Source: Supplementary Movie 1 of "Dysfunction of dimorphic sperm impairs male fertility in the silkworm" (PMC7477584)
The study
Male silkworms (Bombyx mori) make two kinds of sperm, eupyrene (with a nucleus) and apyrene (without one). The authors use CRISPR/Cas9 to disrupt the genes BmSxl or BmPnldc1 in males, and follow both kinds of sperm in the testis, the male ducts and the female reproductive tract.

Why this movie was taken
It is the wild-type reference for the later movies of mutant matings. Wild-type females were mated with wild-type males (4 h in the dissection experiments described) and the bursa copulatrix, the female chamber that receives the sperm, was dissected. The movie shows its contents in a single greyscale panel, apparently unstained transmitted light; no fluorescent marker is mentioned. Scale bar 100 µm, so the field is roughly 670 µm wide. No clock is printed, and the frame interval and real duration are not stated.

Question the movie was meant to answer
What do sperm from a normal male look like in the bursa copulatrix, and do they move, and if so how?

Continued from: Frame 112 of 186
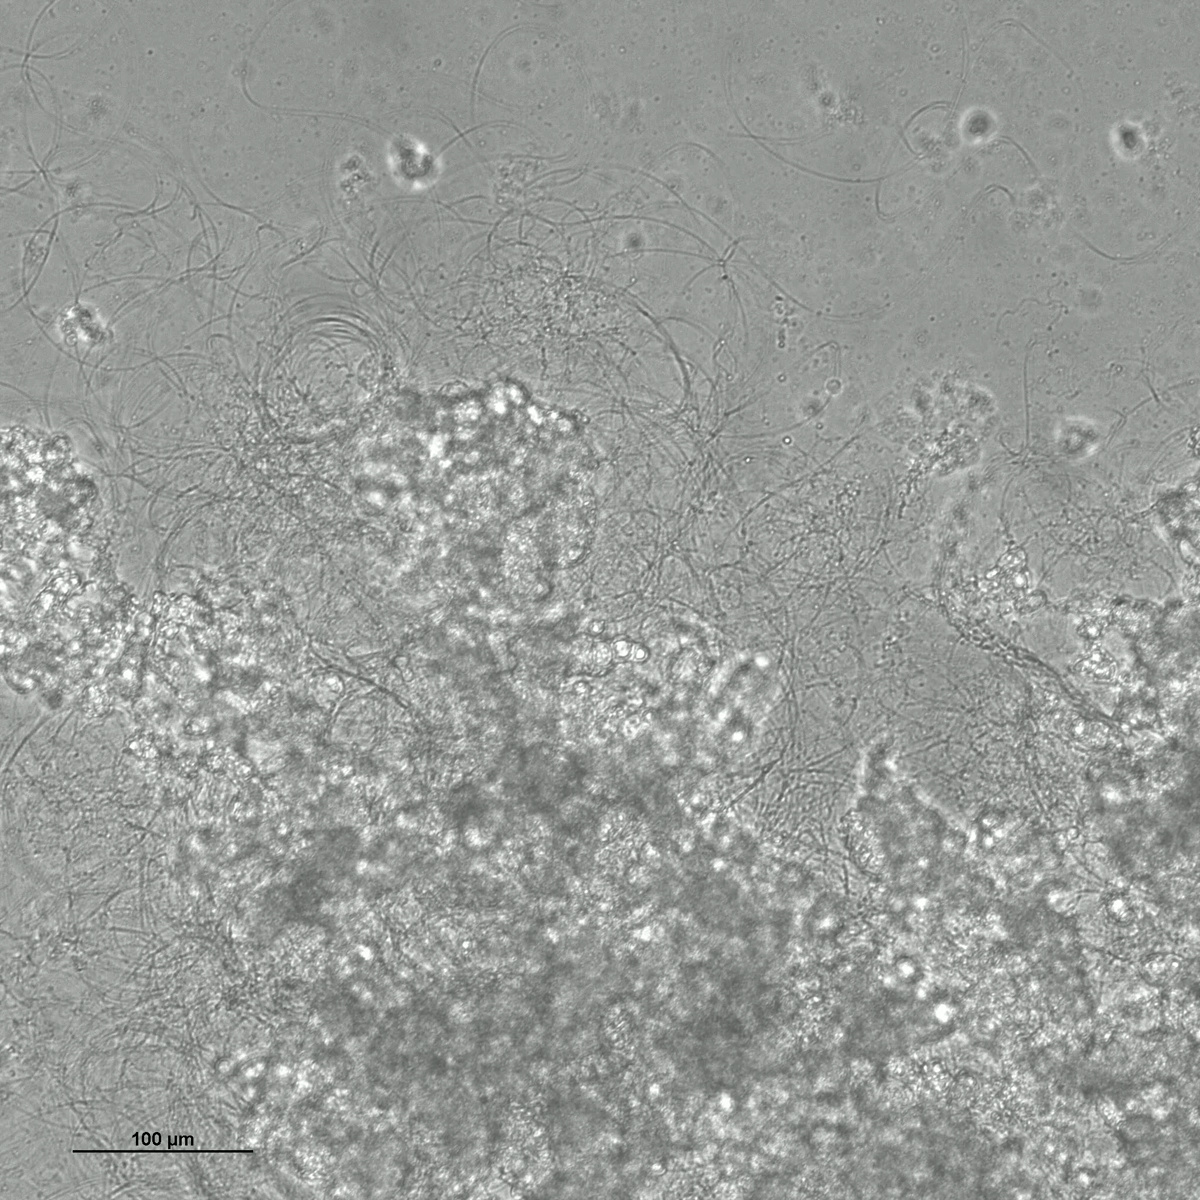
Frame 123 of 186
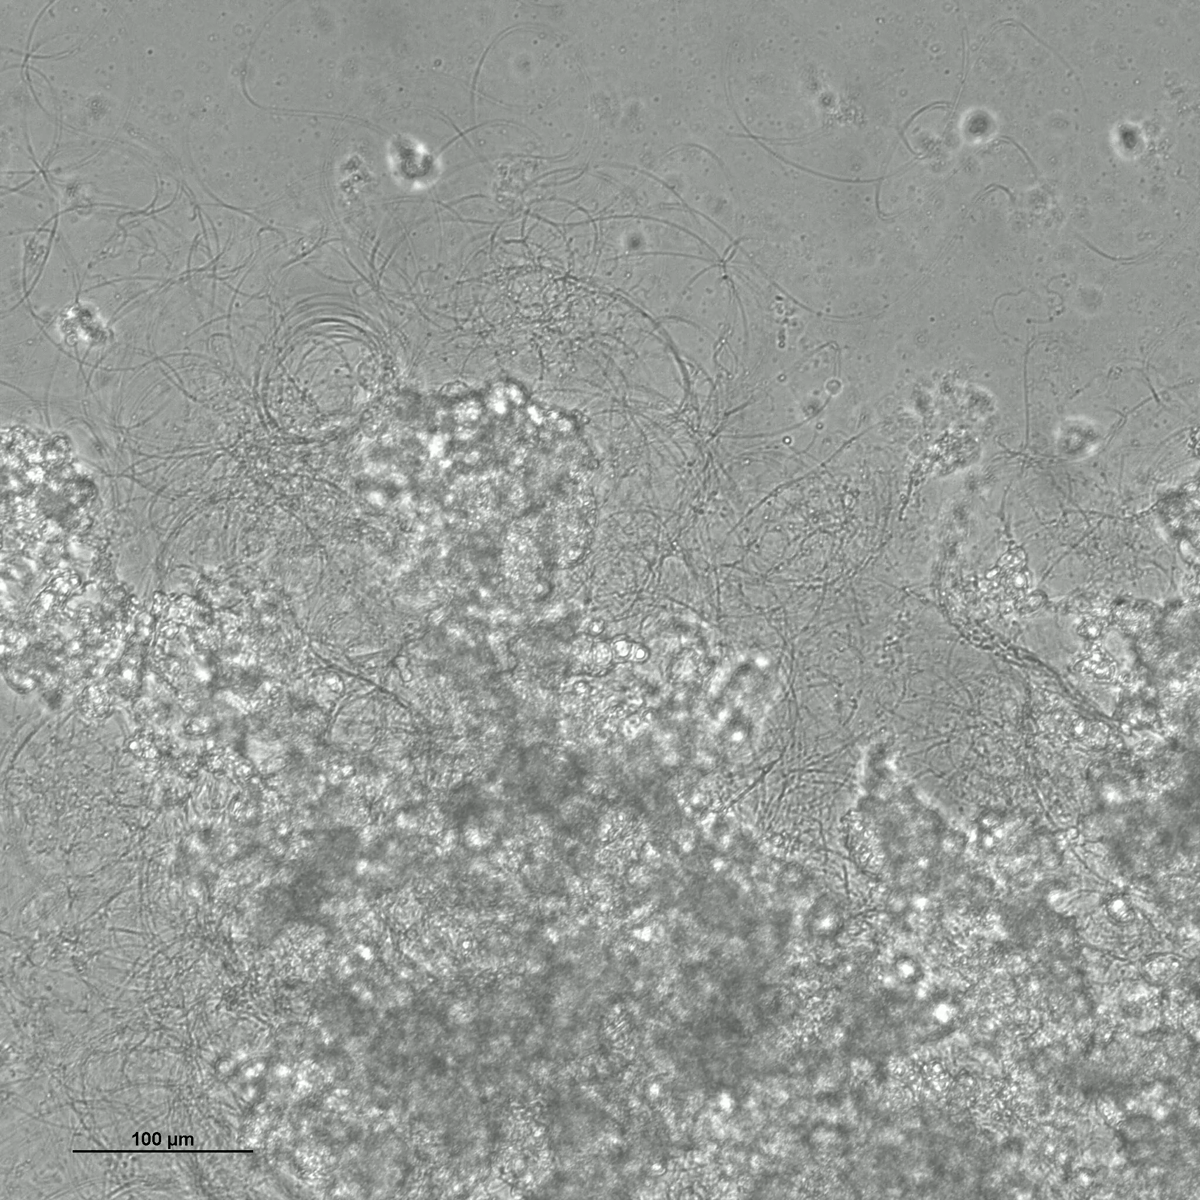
The motile sperm keep bending in place, and the sperm beside the granular material below the cord stay loosely lined up, with a short slackening midway. The thin line along the granular edge is already present when the interval begins, becomes less distinct and is partly restored by the end. Such small rises and falls occur in the other meshes too, so they need no special cause here and make no rhythm.

The clearest change is at the border of the open fluid, where the thin filament goes from a shallow wave to a rounded arch with a hooked end. With few neighbours to push it, its own axonemal bending is the likelier cause, and bends this tight, roughly 10 µm across, are not seen in the smooth arcs. The coil's nested loops keep their form, and its lower rim is slightly fainter, for which a small change in depth is enough. The cord and smooth arcs farther out stay nearly still, and no sperm visibly travels away.

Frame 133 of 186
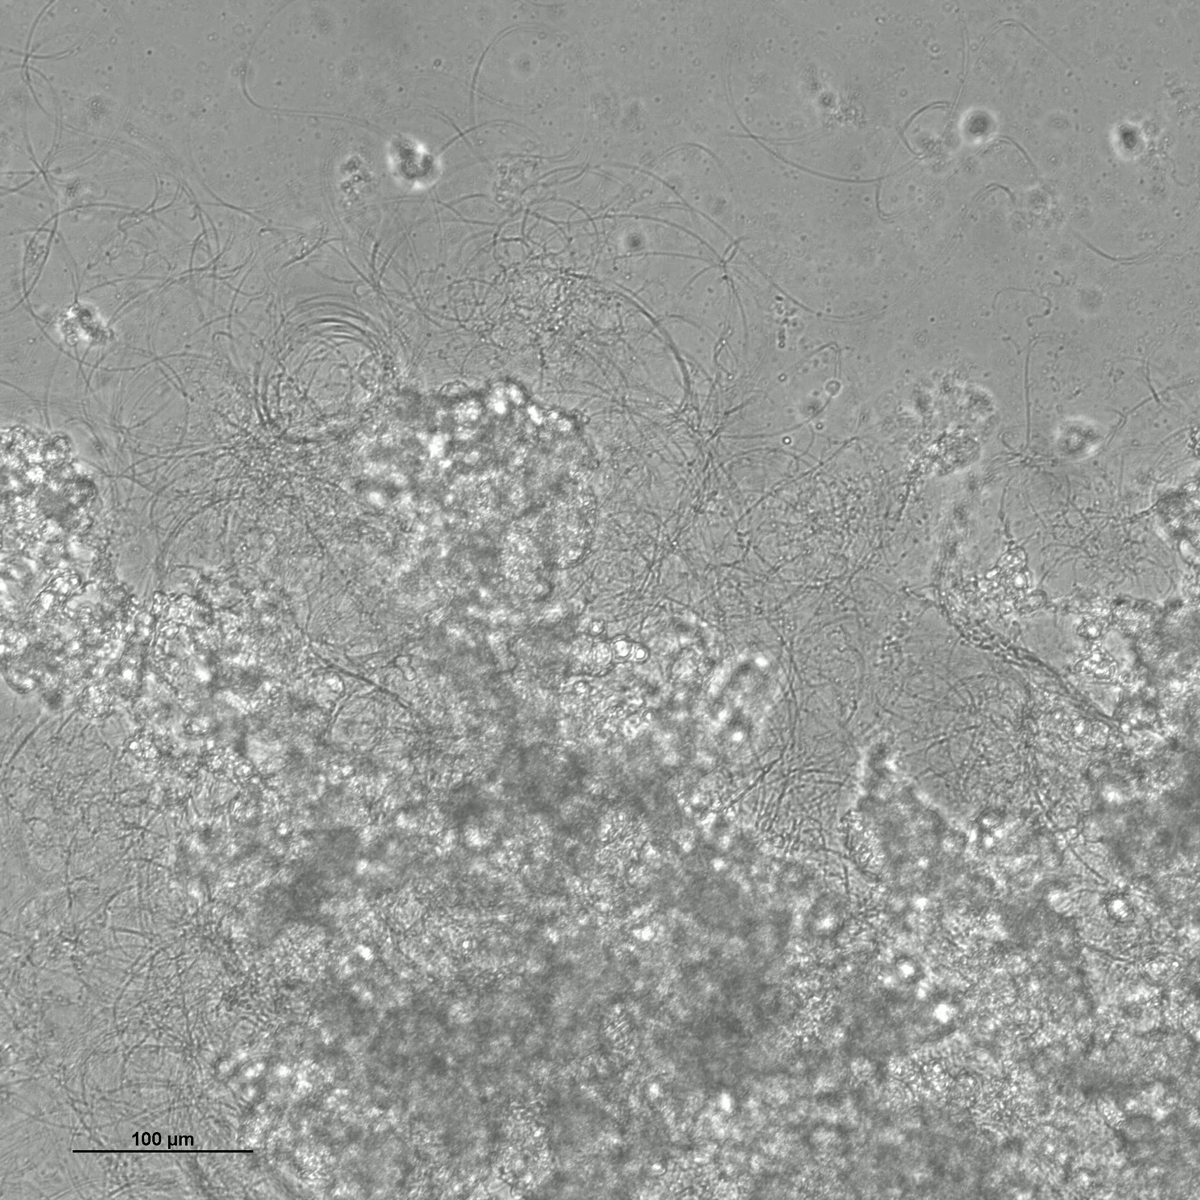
The motile sperm keep bending in place, and the thin line beside the granular material below the cord becomes less distinct. Its alignment falls a little, leaving an uneven strand along the granular edge with a mesh around it. This is a partial loosening, so some flagella may stay snagged at the edge while their free lengths beat or are pushed.

Sperm just below and beside the coil also keep rearranging, with no common direction before or after, so this is turnover in a crowd rather than a change of order. The single thin sperm at the border of the open fluid smooths its arch and keeps a hooked end. The fan keeps its base, and the cord, the coil and the smooth arcs in open fluid stay nearly still, without visible net travel.

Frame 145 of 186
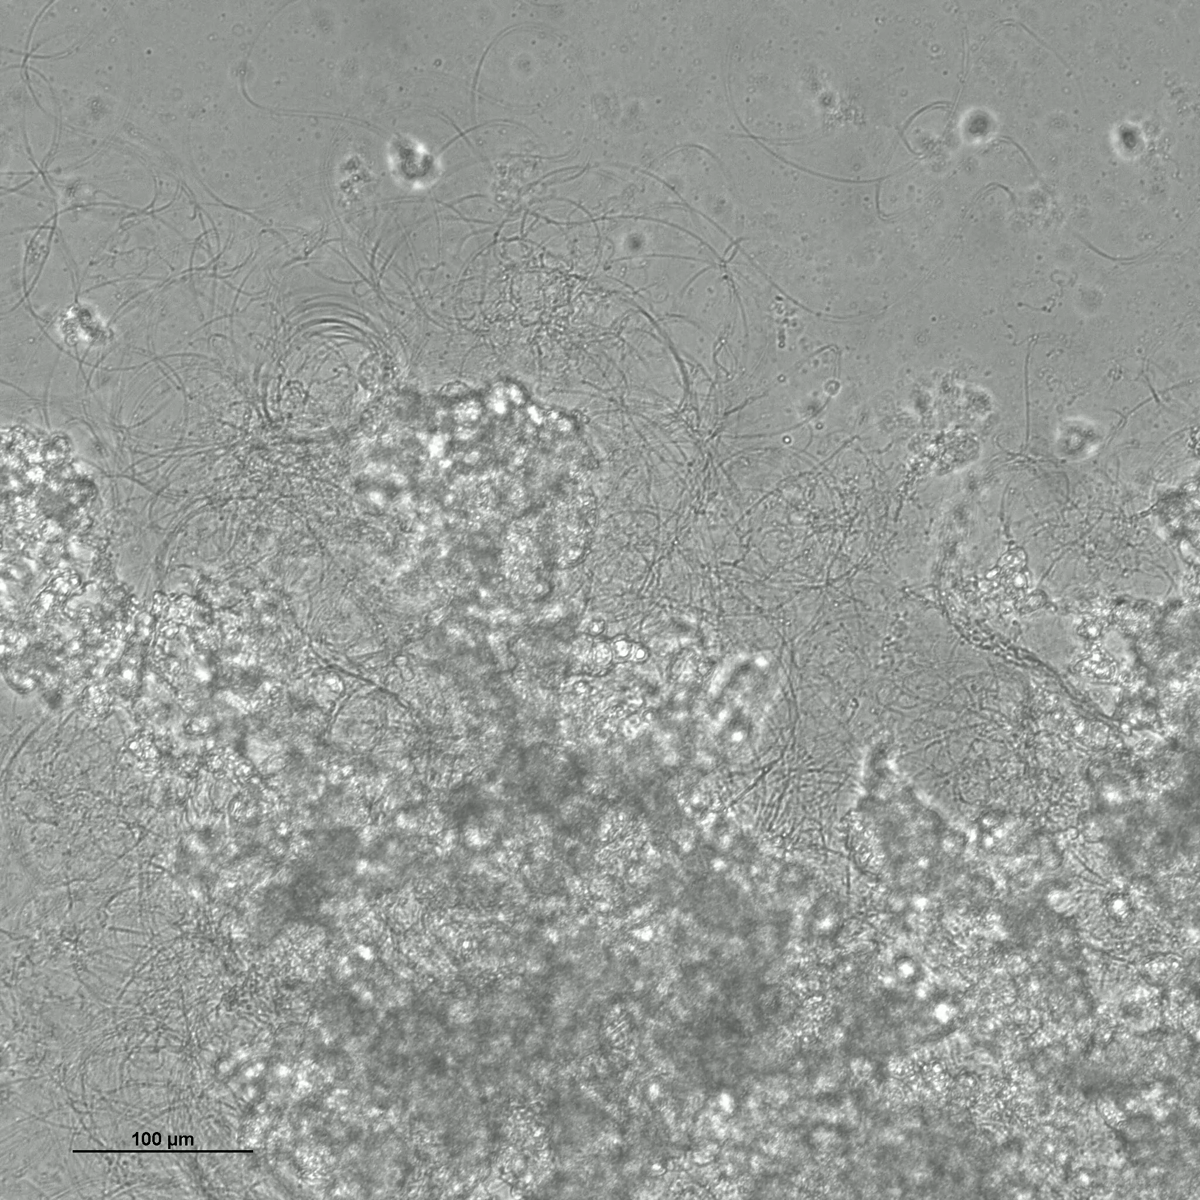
The motile sperm keep bending in place, and the strand beside the granular material below the cord finishes coming apart. Its filaments stay loosely aligned in the first half of the interval, then lose that shared direction and end as an open mesh. The partial loosening seen last time was therefore followed by full dispersal, and any snagging at the edge is probably not enough to hold the flagella together, although some may have left focus.

Below the coil, filaments become at most slightly more parallel, a change no larger than the usual fluctuation there. At the border of the open fluid, the thin hooked filament breaks up its smooth arch into shorter, tighter waves and lies somewhat nearer the mesh, probably by its own beating. It has bent and shifted without leaving the place. The cord, the coil's main loops and the smooth arcs stay nearly still, without visible net travel.

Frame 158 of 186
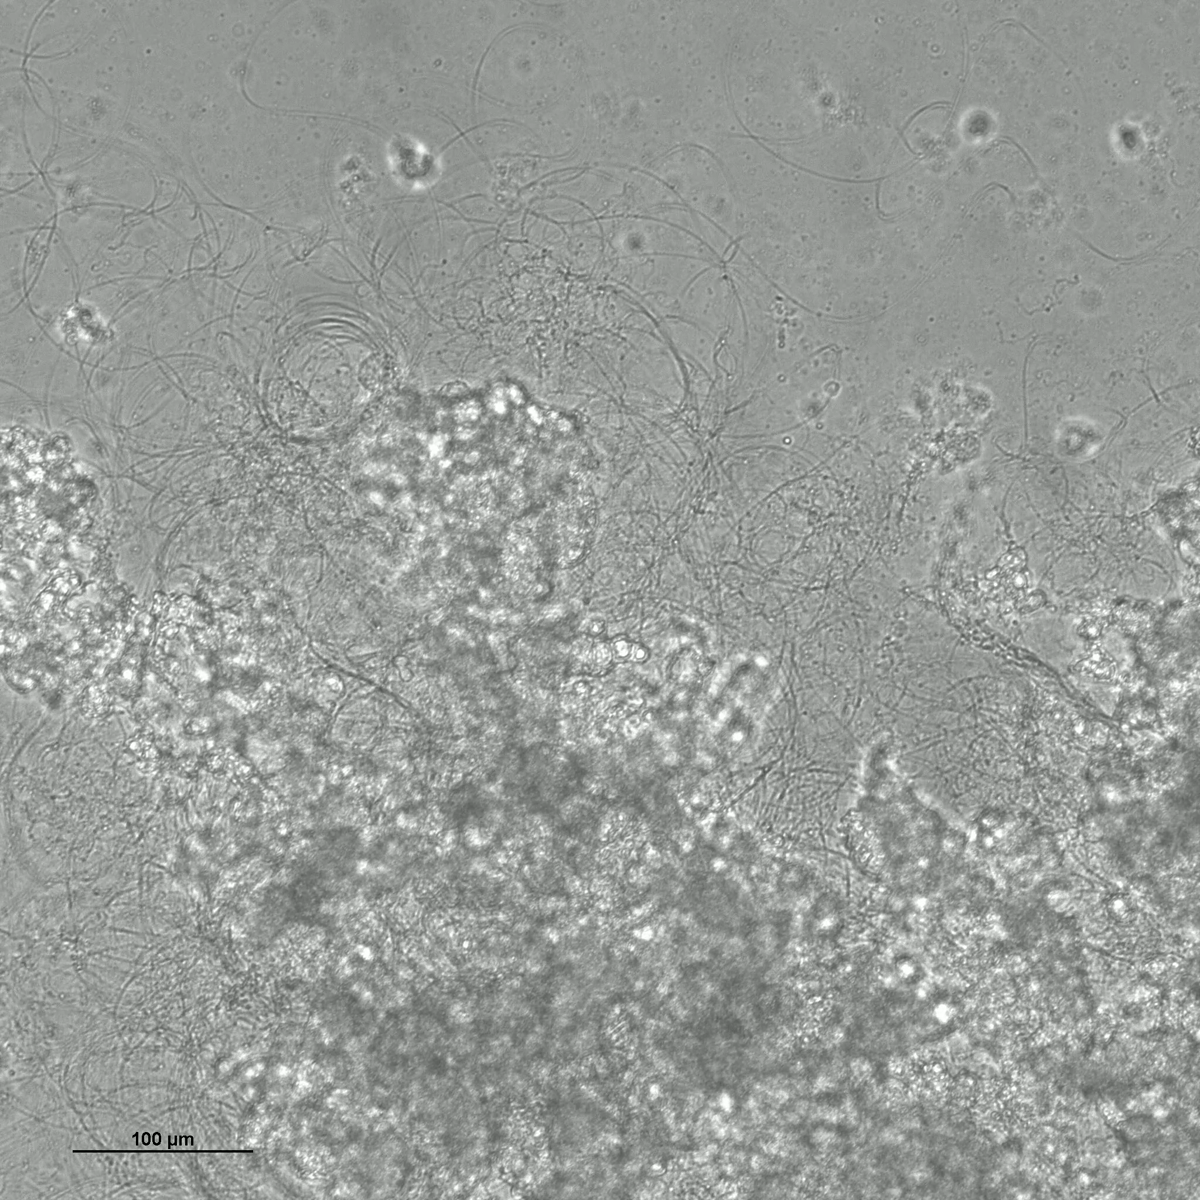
The motile sperm keep bending in place, without a new strand forming. Beside the granular material below the cord, sperm stay in an open mesh, exchanging curves. Below the coil, the slight shared direction of the filaments is gone, as expected if it was a chance overlap.

The coil's lower rim regains contrast and returns to about the distinctness it had at the start. Its nested arcs hold their places above, so a small change in depth, or thin sperm moving in front of the rim, is enough to explain this, and nothing shows the ring turning. The arcs are smooth and thick like those in the open fluid, so they are probably inactive eupyrene sperm, while thin filaments keep moving inside the ring and below it.

Nearer the open fluid, the thin sperm by the globule changes from short waves to an angular bend, more likely by its own beating because few neighbours can push it. The fan keeps its base, and the cord and smooth arcs remain nearly still. Local stirring persists late in the movie, without visible net travel.

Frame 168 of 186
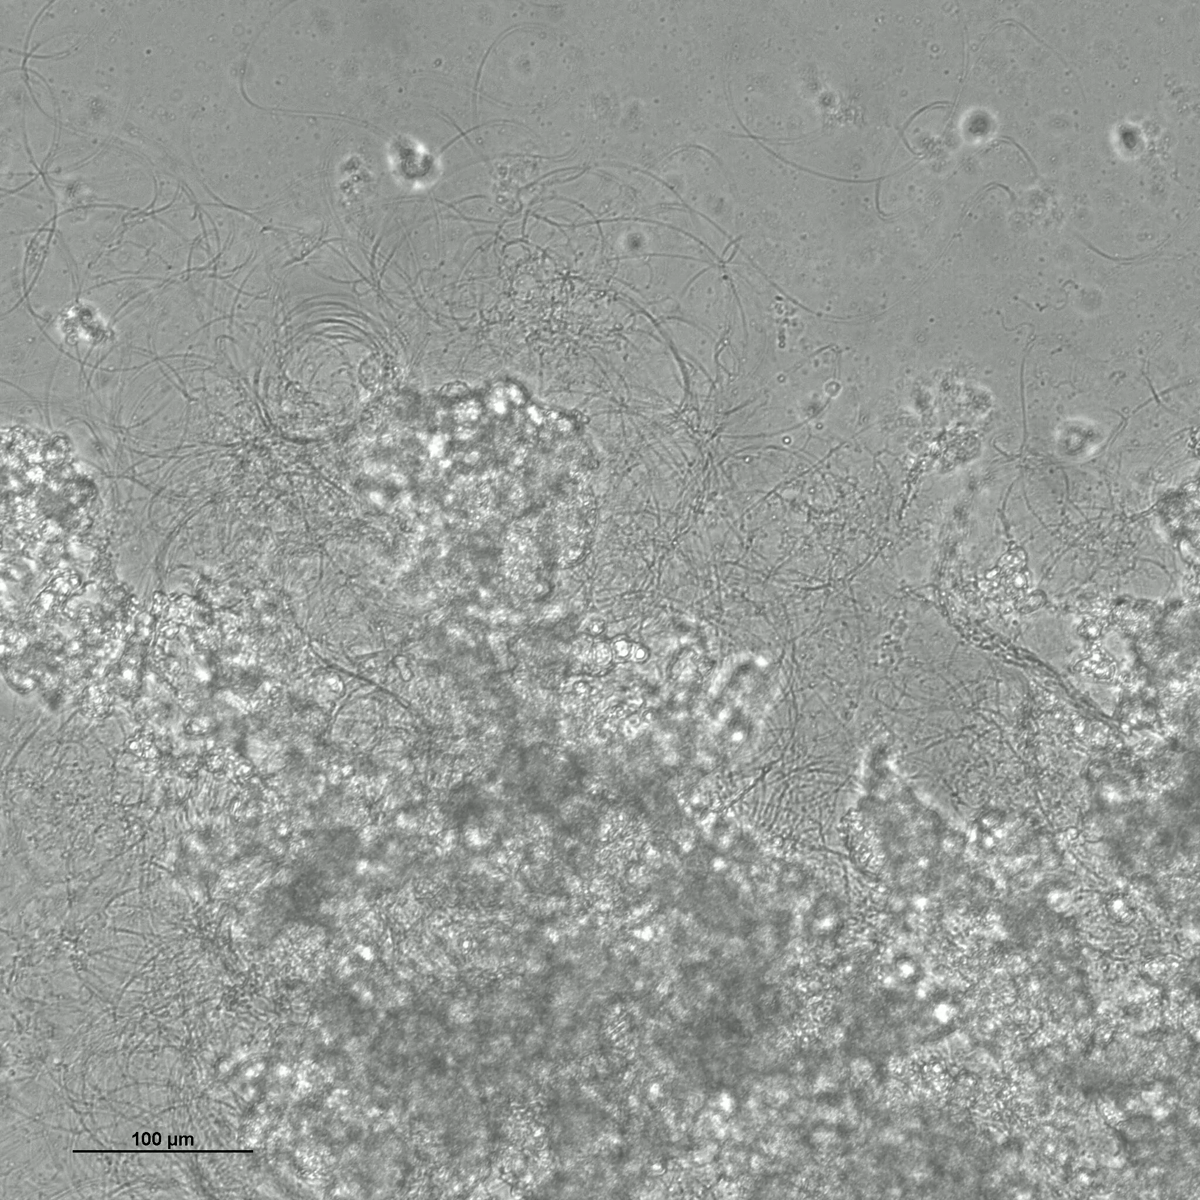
The motile sperm keep bending in place, and the arrangement of the sample hardly changes otherwise. The coil's lower rim stays visible and its nested arcs keep their positions, so the ring persists as a stable stack of smooth sperm, with thin filaments and granules shifting inside it.

In the pocket, filaments beside the granular material below the cord keep crossing without a clear gathering. The fan changes no more than in earlier intervals: its thicker filaments stay on the same base, which fits sperm held in the secretion or not beating.

Toward the open fluid, the thin sperm by the globule goes through an angular bend and ends as a looser curve, and another thin filament below it also bends, probably each by its own beating. The cord and smooth arcs remain nearly still. Stirring thus continues at the level of single flagella, without visible net travel.

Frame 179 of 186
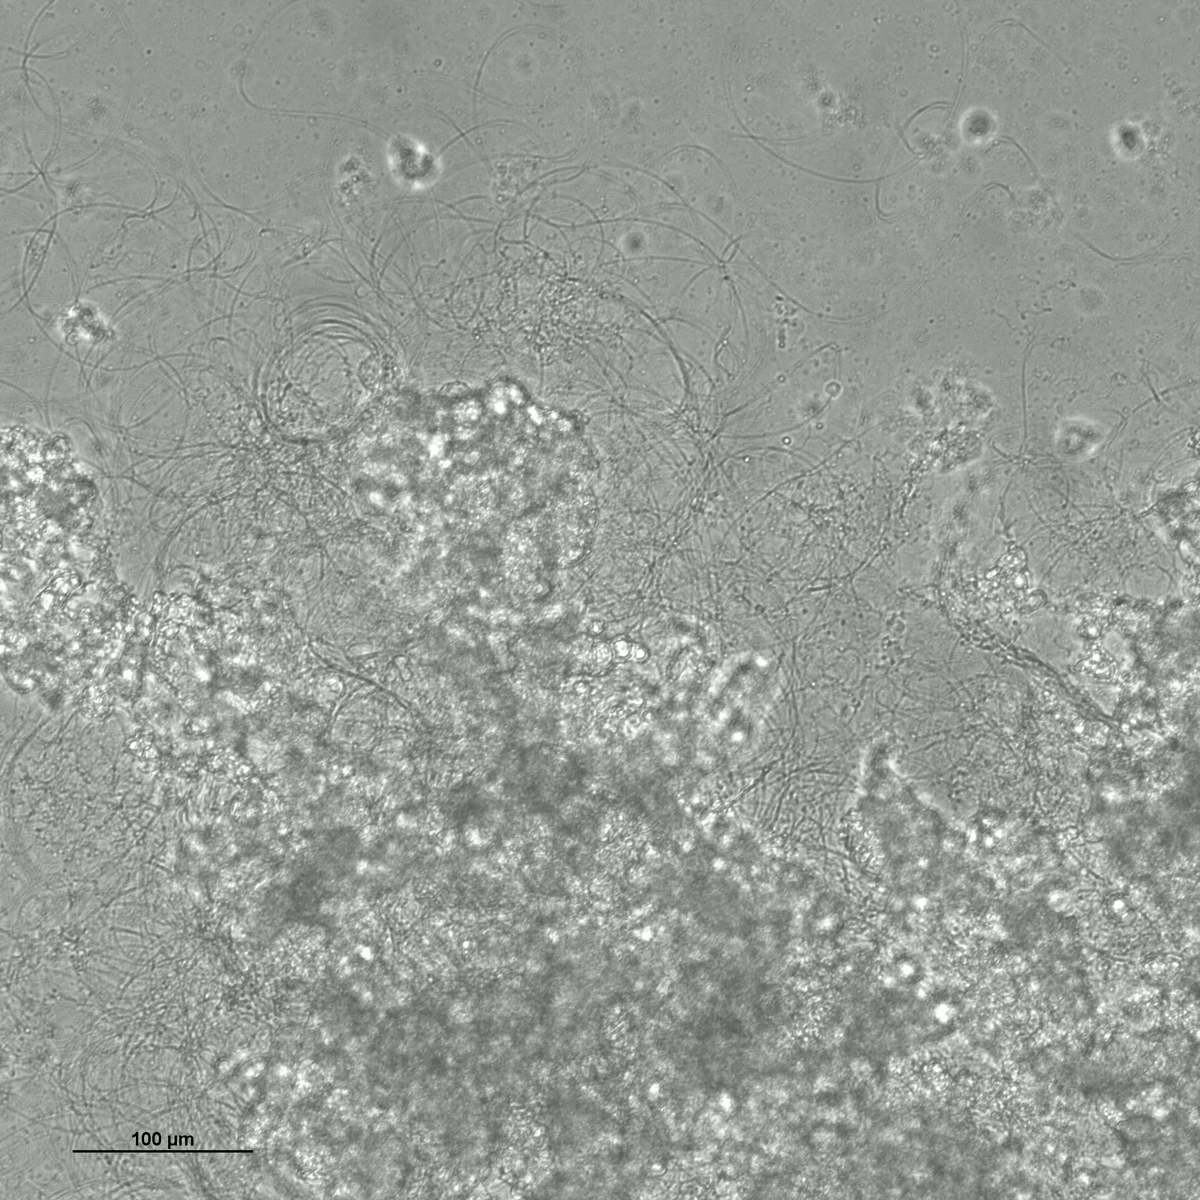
The motile sperm are still bending in place near the end of the movie, and no group forms or breaks up clearly. Beside the granular material below the cord, the thin filaments stay a loose mesh with little net alignment. The fan's filaments keep their layout over the same base, again as expected if they are held or not beating.

Part of the coil's lower rim becomes fainter while the neighbouring stretch and the nested arcs above stay distinct. A small change in depth, or thin sperm moving across the rim, fits this better than sperm leaving the ring, and nothing shows it turning.

The thin sperm beside the globule changes to a zigzag of short bends. The smooth arcs in the open fluid remain nearly still; the one that has moved most has crept only about 3 µm sideways since the start. Activity thus persists in this wild-type sample as local stirring by the thin, probably apyrene, sperm, without visible net travel.

